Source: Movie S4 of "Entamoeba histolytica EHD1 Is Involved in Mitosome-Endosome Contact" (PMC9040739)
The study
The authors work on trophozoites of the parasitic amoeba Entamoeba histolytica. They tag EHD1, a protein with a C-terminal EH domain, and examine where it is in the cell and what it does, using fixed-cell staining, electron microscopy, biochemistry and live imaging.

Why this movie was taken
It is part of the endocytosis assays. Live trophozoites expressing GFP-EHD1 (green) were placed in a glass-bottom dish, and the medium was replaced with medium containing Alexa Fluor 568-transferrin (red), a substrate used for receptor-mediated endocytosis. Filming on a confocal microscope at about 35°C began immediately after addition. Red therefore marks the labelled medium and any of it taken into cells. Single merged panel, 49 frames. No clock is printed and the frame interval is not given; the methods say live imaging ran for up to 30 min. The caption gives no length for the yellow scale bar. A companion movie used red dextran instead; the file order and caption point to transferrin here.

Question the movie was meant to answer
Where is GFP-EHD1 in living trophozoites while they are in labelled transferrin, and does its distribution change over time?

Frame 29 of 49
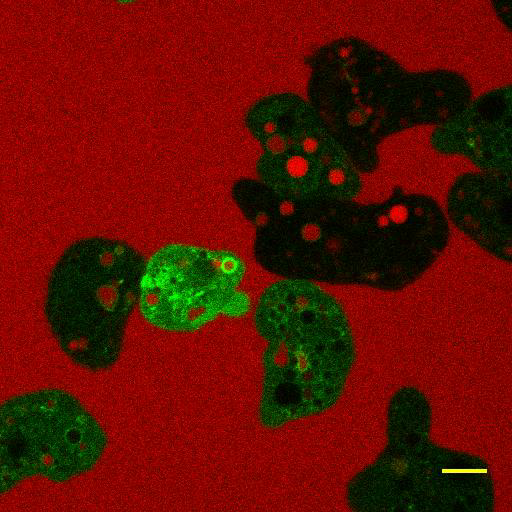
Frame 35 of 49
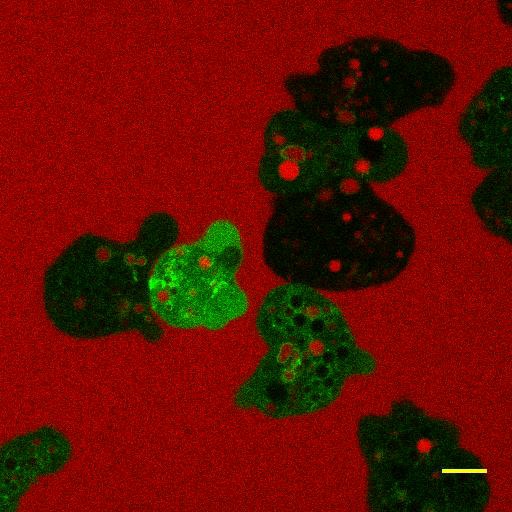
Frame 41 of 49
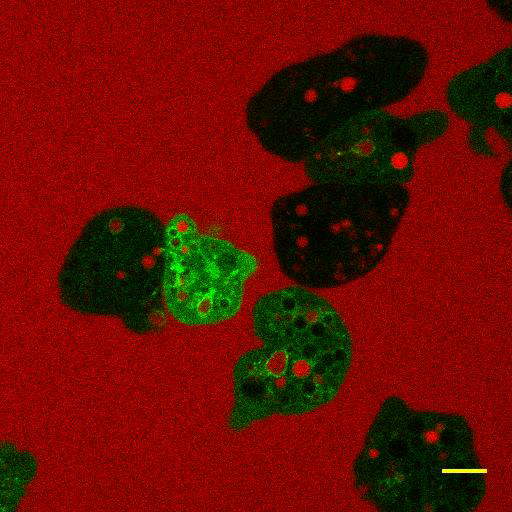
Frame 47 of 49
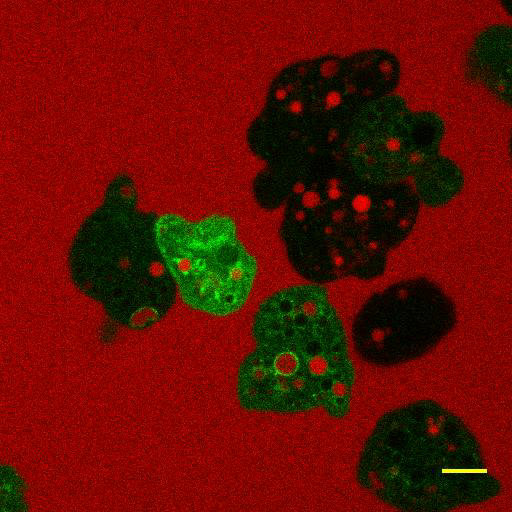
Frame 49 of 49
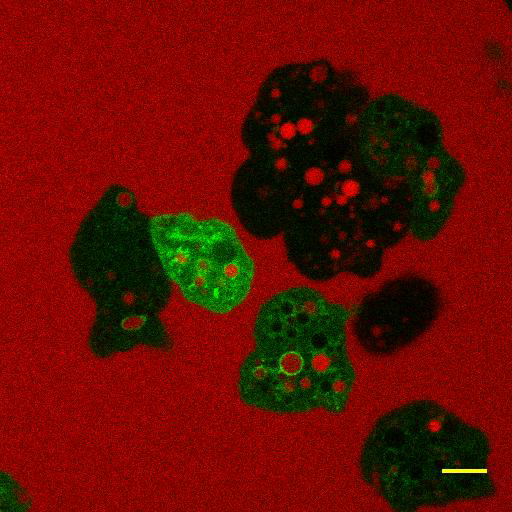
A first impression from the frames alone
An EHD1-lined tail extends from a coated macropinosome toward small transferrin vesicles. Seen: a thin EHD1 line leaves one side of the coated vacuole from about frame 36. It stays joined for several frames and points to small transferrin vesicles, while the vacuole's section shrinks. Established: EHD proteins bind and tubulate membranes in other systems. Inference: this may be a recycling or delivery tubule, which would place EHD1 at live remodelling of macropinosomes. No transferrin is resolved inside the tail.

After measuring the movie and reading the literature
EHD1-coated tail on an amoeba's drinking vacuole
In one living amoeba, a vacuole that had just swallowed medium gathered the protein EHD1 at its rear and then carried a thin EHD1-coated tail for eight frames, which shortened and ended as a bright bead; one clear case was seen, and what made it is untested.

The tail is real, but it is one clear event: 1 of about 6 EHD1-coated vacuoles followed by eye in Movie S4, and none of 2 in the dextran movie, where one has a short stub. Membrane continuity, scission, cargo transfer and EHD1's own role could not be tested in a single plane without a membrane dye or mutant.

What is seen: in the upper-middle moderate expresser a cup closes into a vacuole of labelled medium. It starts almost without an EHD1 rim; the coat appears over frames 29-32, as the authors describe for new endosomes. The coat is stronger on the rear side in frames 32-36, although equal at frame 30 and stronger in front at frames 37-40. From frame 36 to 43 a thin EHD1 line leaves the rear pole at 1.9-2.7 times cytosol, while other bearings stay at or below 1.55. It exceeds the 95th percentile of control vacuoles in 8 of 8 frames, but their maximum in only 3.

Movement offers a clue. Between frames 36 and 37 the vacuole moves 23 pixels and an uncoated neighbour 20, while a red vesicle behind moves 4. A tubule drawn out by streaming from a held-back rear pole fits. Yet the tail lengthens a little more by frame 39, when that gap no longer grows, so streaming may not be the whole cause. At frame 41 a bead lies beyond a dim stretch and is followed to frame 46. Break-up is possible; so is leaving the plane, since the vacuole is blurring.

Two points of the first reading change. The section is flat over frames 36-41, and later falls with dimming. Red at the bead exceeds 99% of isolated EHD1 puncta after colour correction, but nearby red is also higher there, so transferrin inside is only suggested. Recycling remains a guess.

Related lines occur in two other cells: a thread among red vesicles and a bridge between two macropinosomes. The bridge fits the contact signal the paper reports, and a contact tether is the main rival for the tail too. S2 and S5 were only sampled and showed no long tail.

The paper shows tubulation once, on a fixed trogosome in Fig 9; Fig 8, for this experiment, shows none. Macropinosome tubules are known in human cells and purified EHD1 bulges and cuts tubes. What is left as new is one live case with its time order.

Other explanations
1) EHD1 contact or tether to the small vesicle without lumen continuity. For: the paper reports EHD1 polarised at endosome contacts; in the right-hand cell a comparable line tracks an older macropinosome around a younger one, bearing 60 to 155 degrees. Against: the key line reaches 35 px from the centre and tapers from the vacuole. 0.18.
2) Edge-on flattened vacuole or fold. For: single plane, vacuole leaving focus from f42. Against: joined to one pole for eight frames of large displacement. 0.06.
3) Row of separate EHD1 vesicles. For: uneven at f38-39, gap at f41. Against: f36-37 continuous with a conical neck. 0.08.
4) GFP overexpression driving tubulation. Does not deny the tail but limits its meaning; a thinner thread in a dim expresser argues weakly against. No untagged or mock comparison seen.
5) Noise or compression. Against: 1.9-2.7 x cytosol over eight frames. Below 0.02. Compression does distort red in thin green structures.

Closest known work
PMC9040739 (opened): nearest; same protein and movie, fixed trogosome tubulation and contact polarisation. Left as new: one live case on a macropinosome with its time order (rear coat, tail, bead).
PMC8325962 (opened, passages): JIP4/Phafin2 tubules from macropinosomes in human RPE-1 cells, shown continuous by correlative EM. Differs: organism, protein, proof.
PMC6281616 (opened, passages): purified EHD1 bulges tubes, thins the regions between and cuts them. Differs: in vitro.
PMC4214196 (abstract opening only): EHD1 in vesiculating tubular recycling endosomes.
PMC8980073 (abstract opening only): early-late macropinosome fusion in Dictyostelium, a lead for the bridge.
PMC13282721 (opened, keyword passages): EHD review; its Entamoeba hit was the citation of the source paper.

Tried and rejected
I first followed the right-hand cell; its line persists but tracks an older fading macropinosome while the younger one grows, so it reads better as a contact or bridge. Its null (288 vacuole measurements, 95th percentile 1.90) is exceeded in 7 of 10 frames and its maximum (2.48) in none. Automatic tail length in a check was rejected: it gives 0-22 px at f28-34, before the tail. Raw red in the tail was rejected because chroma compression leaks green into red and blue. One S3 crop in a check fell on empty medium and was redone in a check.

